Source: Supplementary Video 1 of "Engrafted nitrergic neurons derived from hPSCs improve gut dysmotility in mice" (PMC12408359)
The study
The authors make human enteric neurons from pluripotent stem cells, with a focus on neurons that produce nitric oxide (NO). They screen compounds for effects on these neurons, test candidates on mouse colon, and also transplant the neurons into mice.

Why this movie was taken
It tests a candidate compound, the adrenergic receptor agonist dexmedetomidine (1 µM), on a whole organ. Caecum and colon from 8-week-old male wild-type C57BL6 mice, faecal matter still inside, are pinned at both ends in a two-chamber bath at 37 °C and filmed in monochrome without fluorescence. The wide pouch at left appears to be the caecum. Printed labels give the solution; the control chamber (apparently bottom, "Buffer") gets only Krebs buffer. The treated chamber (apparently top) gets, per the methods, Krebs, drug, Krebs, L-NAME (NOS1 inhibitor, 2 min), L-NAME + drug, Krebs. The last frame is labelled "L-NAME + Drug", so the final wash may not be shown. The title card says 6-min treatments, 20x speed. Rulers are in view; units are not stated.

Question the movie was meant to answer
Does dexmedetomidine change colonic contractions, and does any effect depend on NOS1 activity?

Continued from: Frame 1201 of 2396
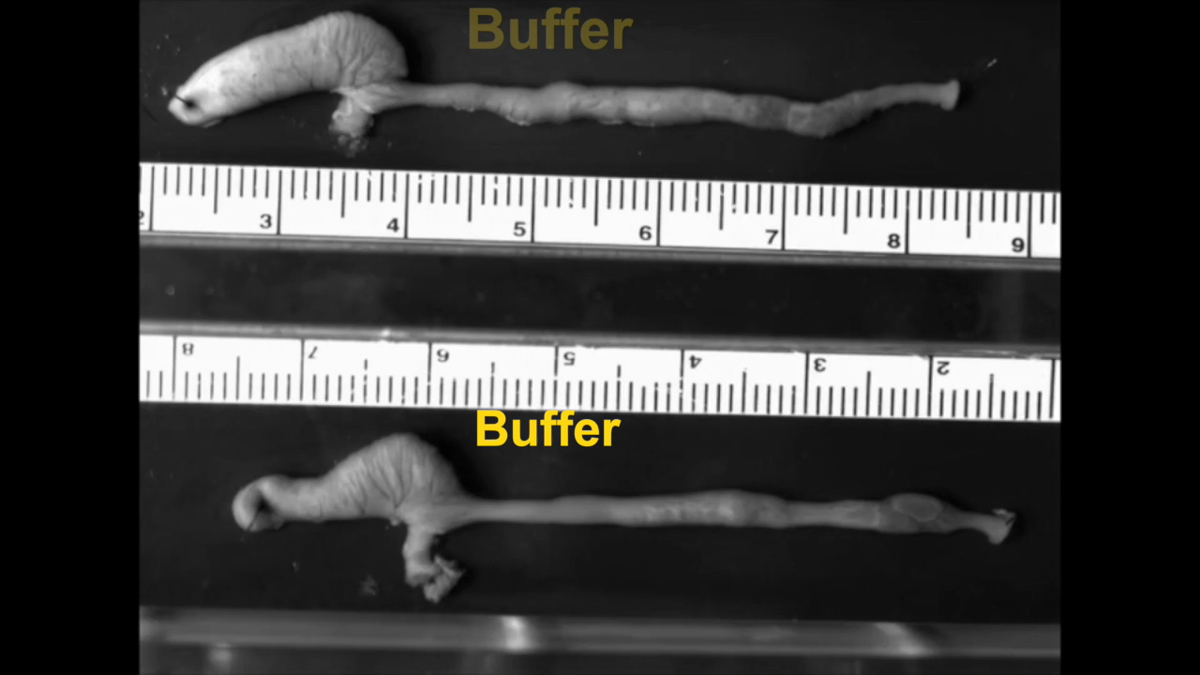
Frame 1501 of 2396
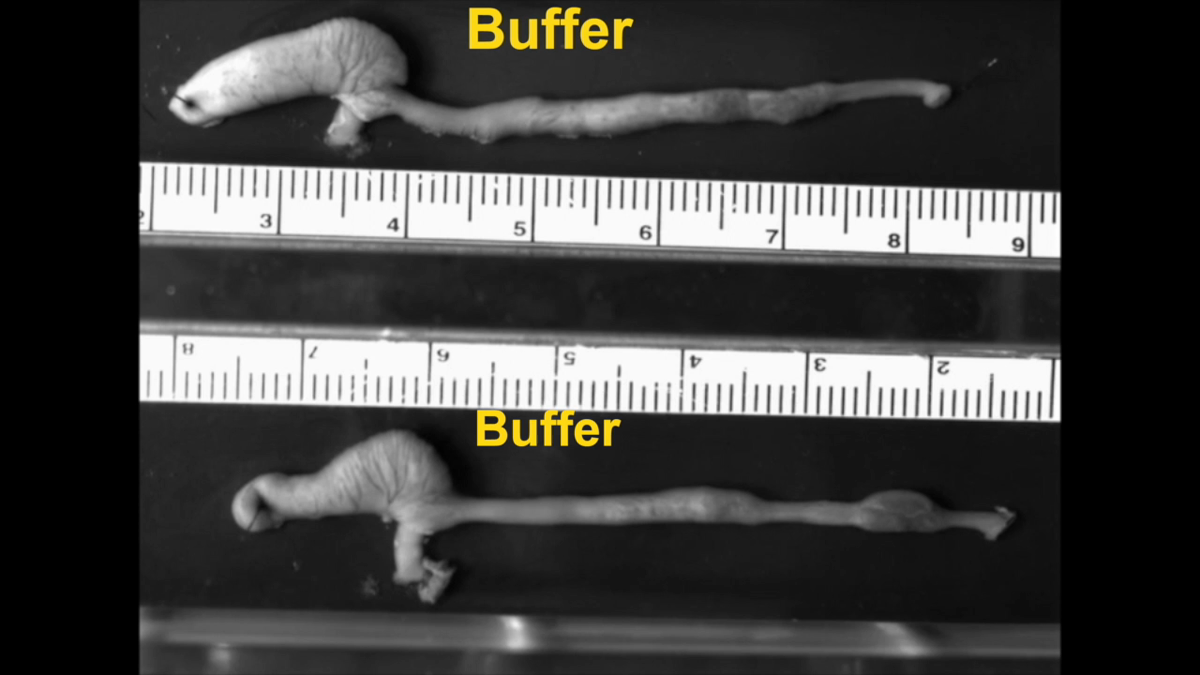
The upper colon stays rhythmically active through the Krebs wash, cycling about every 50 s, essentially the pace it kept in dexmedetomidine. The body snaps toward the caecum and the proximal segment bows, then both recover. The larger retractions reach about 2.5–3.8 mm, somewhat more than the 1.5–2.9 mm seen in drug, and the body now sits about 3 mm from its position early in the wash. As it retracts, the thin anal segment stretches and its tip is drawn up to about 1 mm orally. Longitudinal muscle shortening along the body explains both, with the slack proximal wall folding as it is compressed.

Somewhat stronger retraction would fit release from an inhibitory drug effect, such as α2-receptor suppression of acetylcholine release, but the gain is modest and comes from one organ. The buffer-only colon varies as much without drug: its contents still jump by 1–3 mm, it briefly arches, and the oval swelling in its distal end now widens the wall to about 3.3 mm while the segment before it stays narrow.

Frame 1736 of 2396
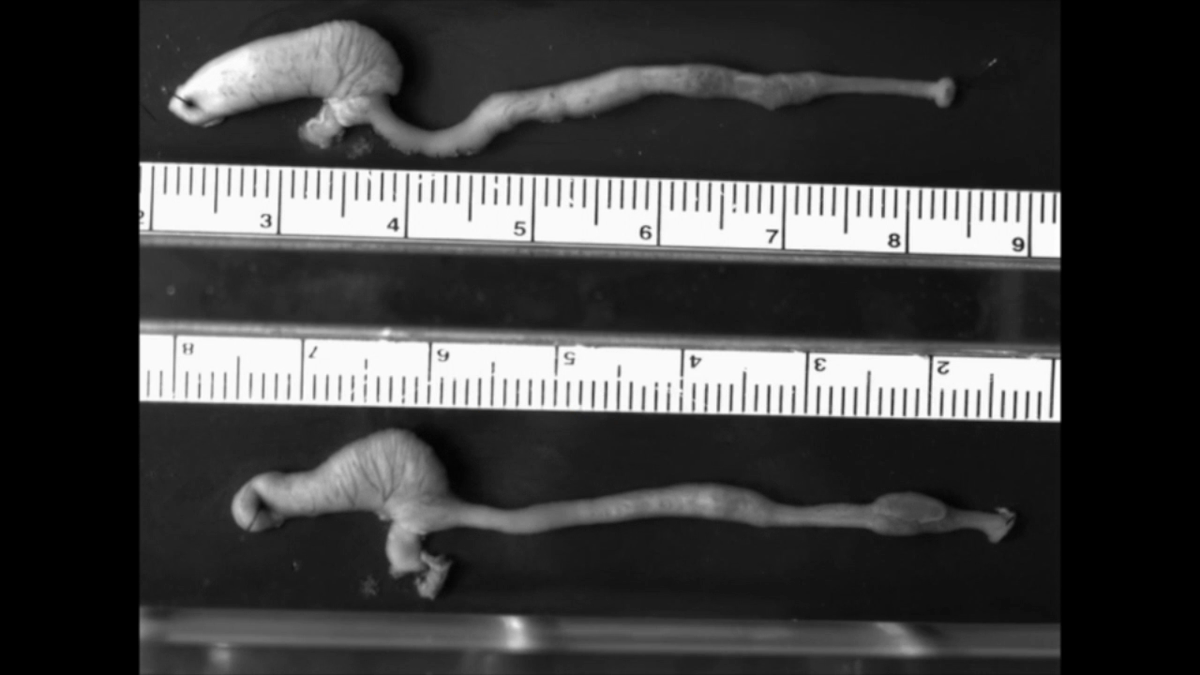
By the end of the Krebs wash, the upper colon is still cycling about every 45–50 s. Its body retracts by about 3–4 mm in the stronger cycles, at least as far as before drug, and the proximal segment now buckles again, more sharply than before. In this last retraction the content-filled body sits 2–3 mm further toward the caecum than in the straight phases, and the ileal stump is displaced orally. The distal body probably shortens through longitudinal muscle, compressing a proximal wall that is relaxed or elongated and so folds. The same fold accompanied retraction at baseline, though it was shallower.

Rhythm and reach are therefore close to their pre-drug values, while the deeper folding that began with the drug period persists. That could reflect lingering dexmedetomidine, a slacker mounting after the first cut, redistributed contents or drift. The buffer-only colon's contents still shuttle by 1–3 mm, and its distal swelling remains, about 3.4 mm across.

The labels have gone without a shift in the rulers, so this is probably the wash ending. This cycle is the reference for L-NAME.

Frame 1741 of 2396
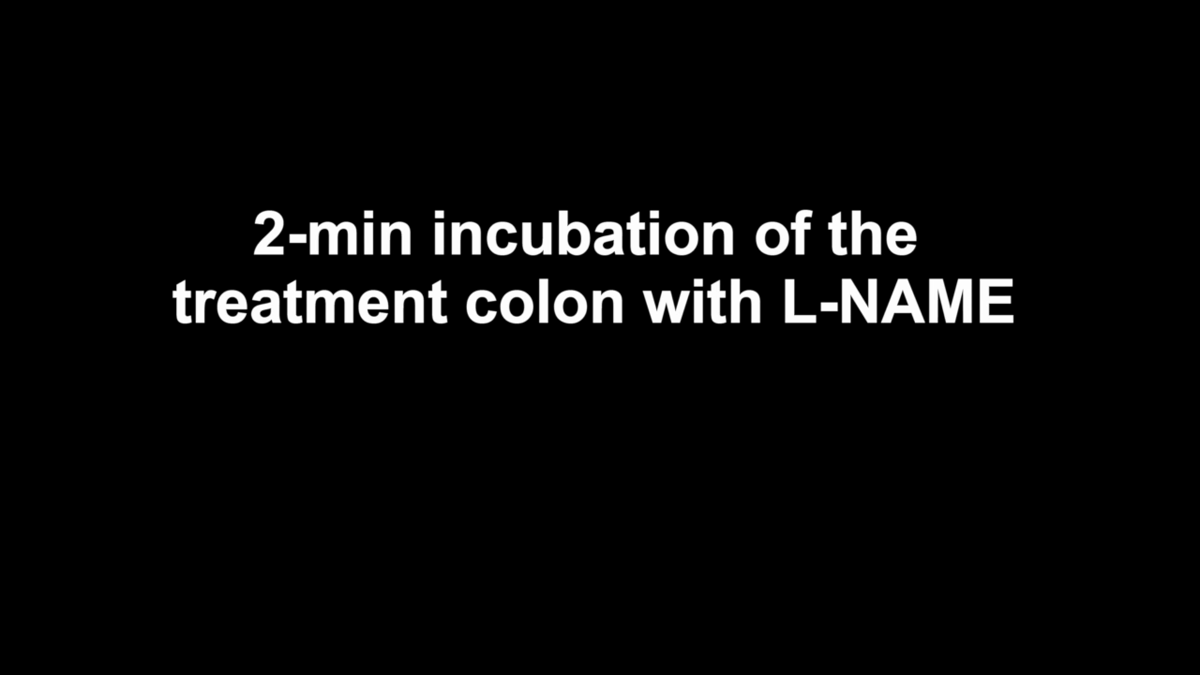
The treatment colon is now stated to be incubating in L-NAME for 2 min, but a title card replaces the tissue, so its response cannot be seen here. The card supports the reading that the Krebs wash ended with the proximal segment still buckled.

L-NAME is an arginine analogue that tissue esterases convert to L-nitroarginine, which occupies the NOS active site. Myenteric neurons should then make less NO, and smooth muscle and interstitial cells should lose cGMP-mediated restraint, while purinergic inhibition through P2Y1 receptors can persist. In isolated mouse colon, L-nitroarginine makes motor complexes more frequent, most strongly soon after it is added [PMC11937701]. Two minutes may still be too short for full block, because the inhibitor must cross the wall, be hydrolysed and bind slowly.

If L-NAME alone is not filmed, a change in the next footage could come from lost NO tone rather than from blocking the action of dexmedetomidine. The modest difference between drug and wash gives little effect to reverse.

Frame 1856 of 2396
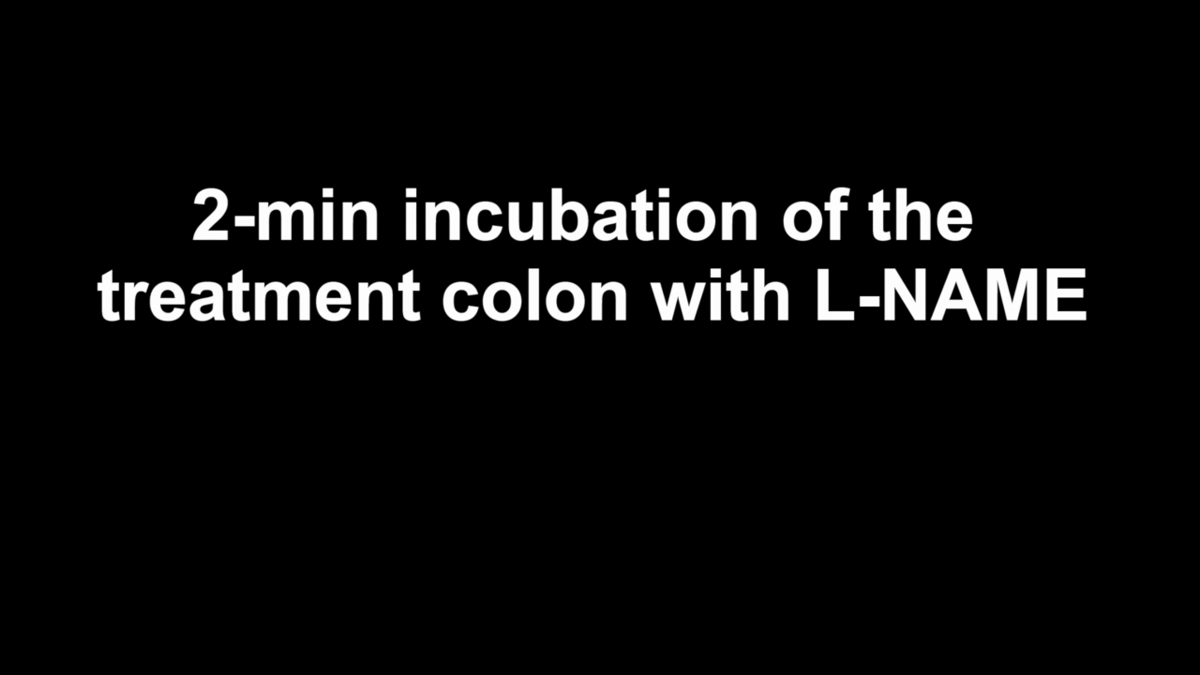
The colon's response to L-NAME remains unseen, because the title card fills this whole interval; the incubation is stated, not filmed, so no effect of losing NO can be read.

The next comparison can still separate some mechanisms. If dexmedetomidine acts through α2-receptors on cholinergic terminals, reduced acetylcholine release should persist with NOS blocked, so the longitudinal shortening should again look restrained. If it needs NO from myenteric neurons, its effect should shrink or disappear. Neither outcome would be clean here: the drug-phase change was modest and did not clearly wash out, and a second exposure may meet desensitized receptors or residual drug. The control colon is described as receiving only buffer, so it can reveal drift but not what L-NAME does alone. Stronger contractions next could therefore simply reflect lost nitrergic restraint.

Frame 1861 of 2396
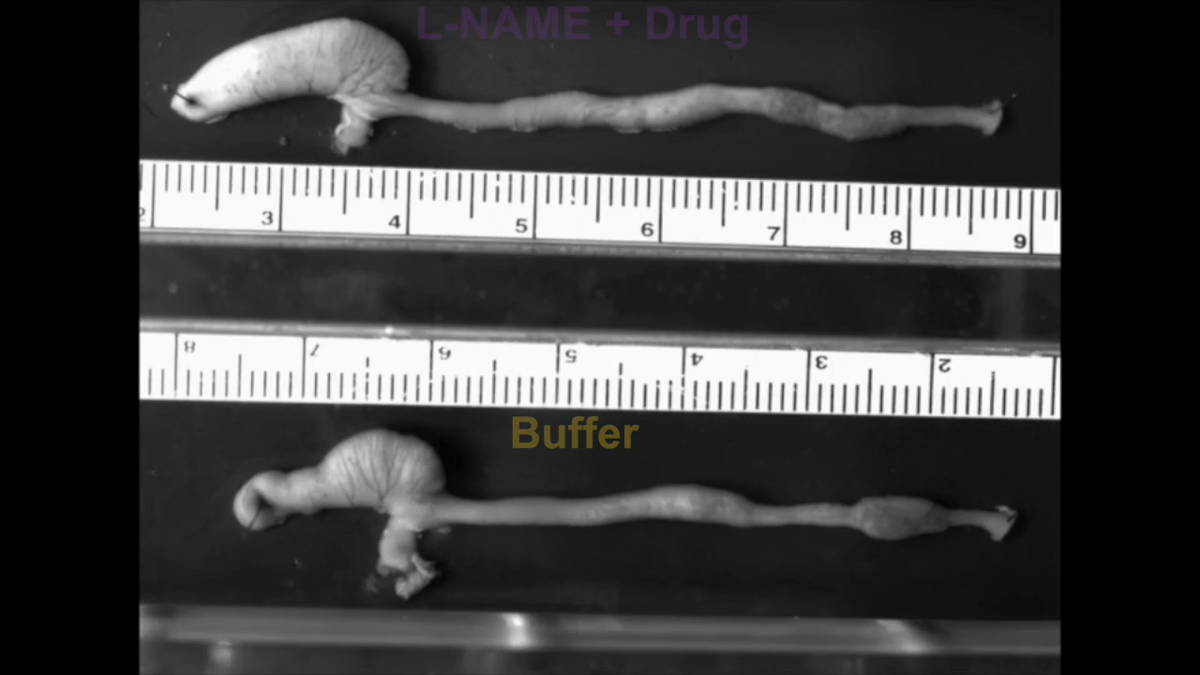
The upper colon enters combined L-NAME and dexmedetomidine under a changed mechanical load, because its anal end has been re-pinned during the unseen gap. The pin now passes through the tip, which lies nearly 4 mm further from the caecum than at the end of the wash, while the caecal edge has barely moved. The wall is therefore held longer. Its segment just past the caecum is slim and nearly straight, the content-filled body bends gently and lies about 7 mm nearer the anus, and the sharp buckle that ended the wash is gone. Stretch plus the relaxed phase of the usual cycle can explain this posture without invoking either compound.

The colon has not clamped down along its length, so any lost NO restraint has not produced obvious sustained, whole-organ contraction. Weaker or phasic effects remain possible, and purinergic inhibition may persist. Stretch is not neutral either: in mouse colon, lengthening the wall can itself trigger contractions [PMC11937701].

The buffer-only colon keeps its mounting, and still holds separate mid-colon and distal contents with a narrow segment between. A tethered tip should limit how far the treated body can travel, so travel can no longer be compared directly with the wash.

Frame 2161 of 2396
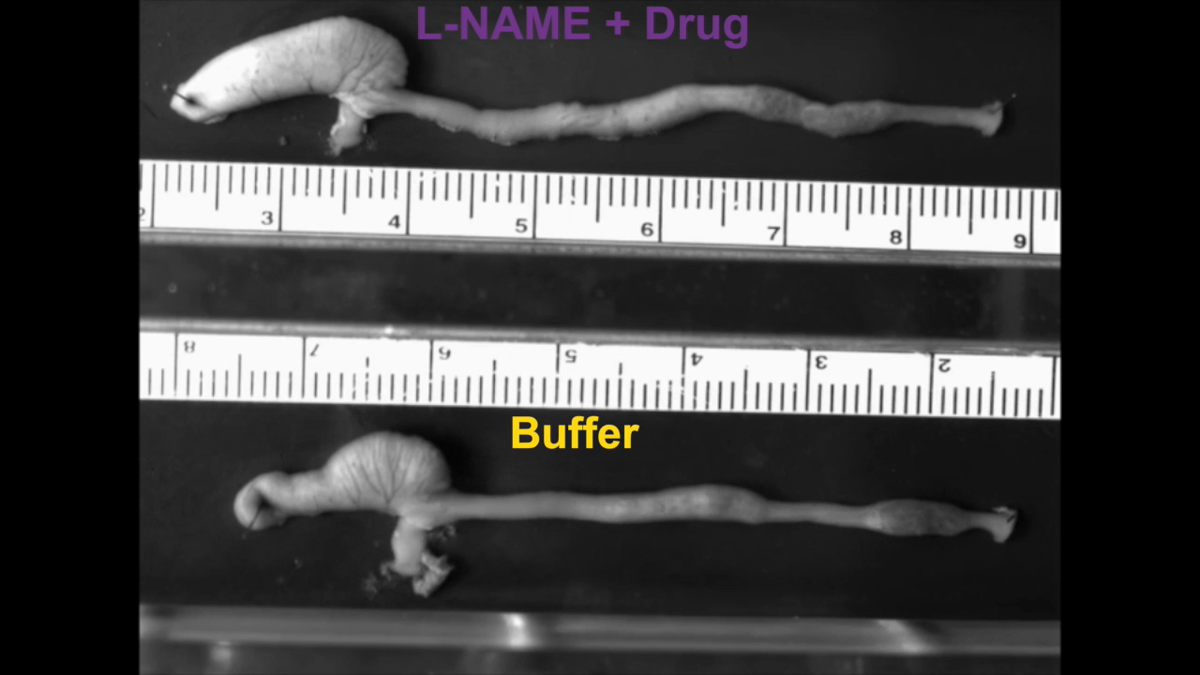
The upper colon keeps cycling in L-NAME plus dexmedetomidine, and its proximal segment buckles sharply rather than staying straight. In this interval, about 3.3 min if treatments last 6 min, roughly eight bows appear, one every 25–30 s. Most last only about 10 s, and the deepest reach 2.5–3 mm, at least as deep as those in drug alone or in the wash. A local indentation between content masses probably reflects circular contraction.

The content-filled body is pulled toward the caecum by only about 1–2 mm per cycle, roughly half its earlier travel, and the anal tip, which used to be drawn in by about 1 mm, is now immobile. That pattern fits longitudinal contraction working against a stretched, firmly pinned anal end, so the smaller travel need not mean weaker muscle. Suppressed acetylcholine release through α2-receptors, poorer coordination without NO or rundown could add to it. The strong sustained contraction that lost NO restraint might cause has not appeared. The buffer-only colon still shuttles its contents by about 1.5–2.5 mm, making a shared bath failure unlikely. Without L-NAME alone filmed, NOS1 dependence remains unproven.

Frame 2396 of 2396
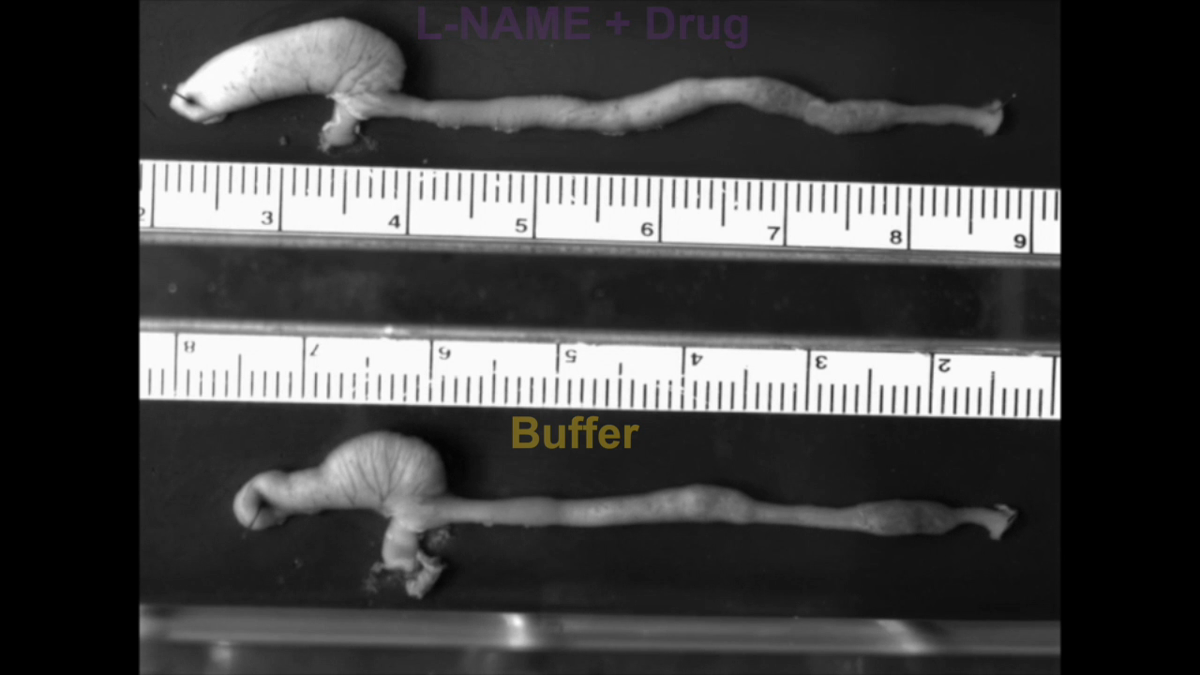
The upper colon ends L-NAME plus dexmedetomidine still contracting rhythmically. Its proximal segment bows about every 25–45 s, in places by more than 2 mm, then recovers, and is now nearly straight. The body slides only about 1–1.5 mm toward the caecum in the larger cycles and its pinned anal tip does not move, and nothing is expelled.

The pacing drive, from interstitial cells or enteric neurons, thus survives both compounds, and its frequency stays close to that in drug alone. What is reduced is how far the wall travels, and the re-pinned anal end is a sufficient explanation for that. Less acetylcholine release, poorer coordination without NO or rundown remain possible. The buffer-only colon's contents also travel less in this period than before, about 1.5–2 mm per cycle, so part of the decline is shared by untreated tissue.

The labels fade without a final wash. With no L-NAME-alone footage, a changed mounting and no clear loss of rhythm during the first exposure, this pair cannot establish that dexmedetomidine acts through NOS1.

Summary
The colon moves its contents with its own wall circuit: stretch engages enteric excitatory and inhibitory neurons, while interstitial cells of Cajal add pacing. In about 6 min of Krebs (frames 121–656), the treated colon cycled about every 45 s: its body snapped 2–3.5 mm toward the caecum, the proximal wall buckled, and the body drifted back, probably by longitudinal shortening and relaxation. During dexmedetomidine (661–1196) the same cycle continued at about 50 s with retractions of about 1.5–3 mm and deeper bows. In the wash (1201–1736) it kept the same pace, and stronger retractions reached 3–4 mm. L-NAME alone was not filmed, and the treated colon's anal end was re-pinned nearly 4 mm further out during that gap. In L-NAME plus drug (1861–2396) the cycle persisted with brief bows up to 2.5–3 mm, but the body travelled only 1–2 mm. The buffer colon cycled throughout with jumps of 1–4 mm, and developed a distal swelling. Neither colon expelled contents. Times assume uniform 6-min periods.

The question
Not clearly for the drug, and not for NOS1. Dexmedetomidine neither stopped nor clearly slowed the rhythm: cycle length was about 45 s before, 50 s during and 49 s after. Retractions were slightly smaller in drug and larger in the wash (medians about 2.5, 2.0 and 3.2 mm), a direction that fits mild inhibition, but the buffer colon varied as much and the drug period follows an unseen cut. With L-NAME plus drug, travel roughly halved. The treated colon had just been stretched and firmly pinned, and buffer-colon travel also fell by about a third, so this cannot be assigned to NOS block. Without L-NAME alone, a final wash, constant mounting or replicates, NOS1 dependence remains unresolved.

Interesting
1. The treated colon's anal tip jumps nearly 4 mm outward between 1736 and 1861, the pin then passes through it, and its former 1 mm sway stops. This is re-pinning, not falling muscle tone, and confidence is high. Stretch alone can alter enteric reflexes, so repeating L-NAME with unchanged pins and a force transducer would separate load from drug.

2. The same cycle runs in both organs: fast pull toward the caecum, slow return, about every 45–60 s when regular. That is faster than the 2–4 min reported for neurogenic motor complexes in isolated mouse colon [PMC3796268, PMC11937701], so it may be a myogenic or mixed rhythm. Confidence is moderate. Tetrodotoxin with longitudinal and circular recording would test this.

3. The buffer colon's distal end widened from about 2.7 to 3.4 mm while the segment before it narrowed from about 2.1 to 1.6 mm, then partly relaxed. An untreated colon thus redistributes its contents over the same half hour. The change is fairly certain, its cause unknown; time-matched vehicle colons would define this drift.

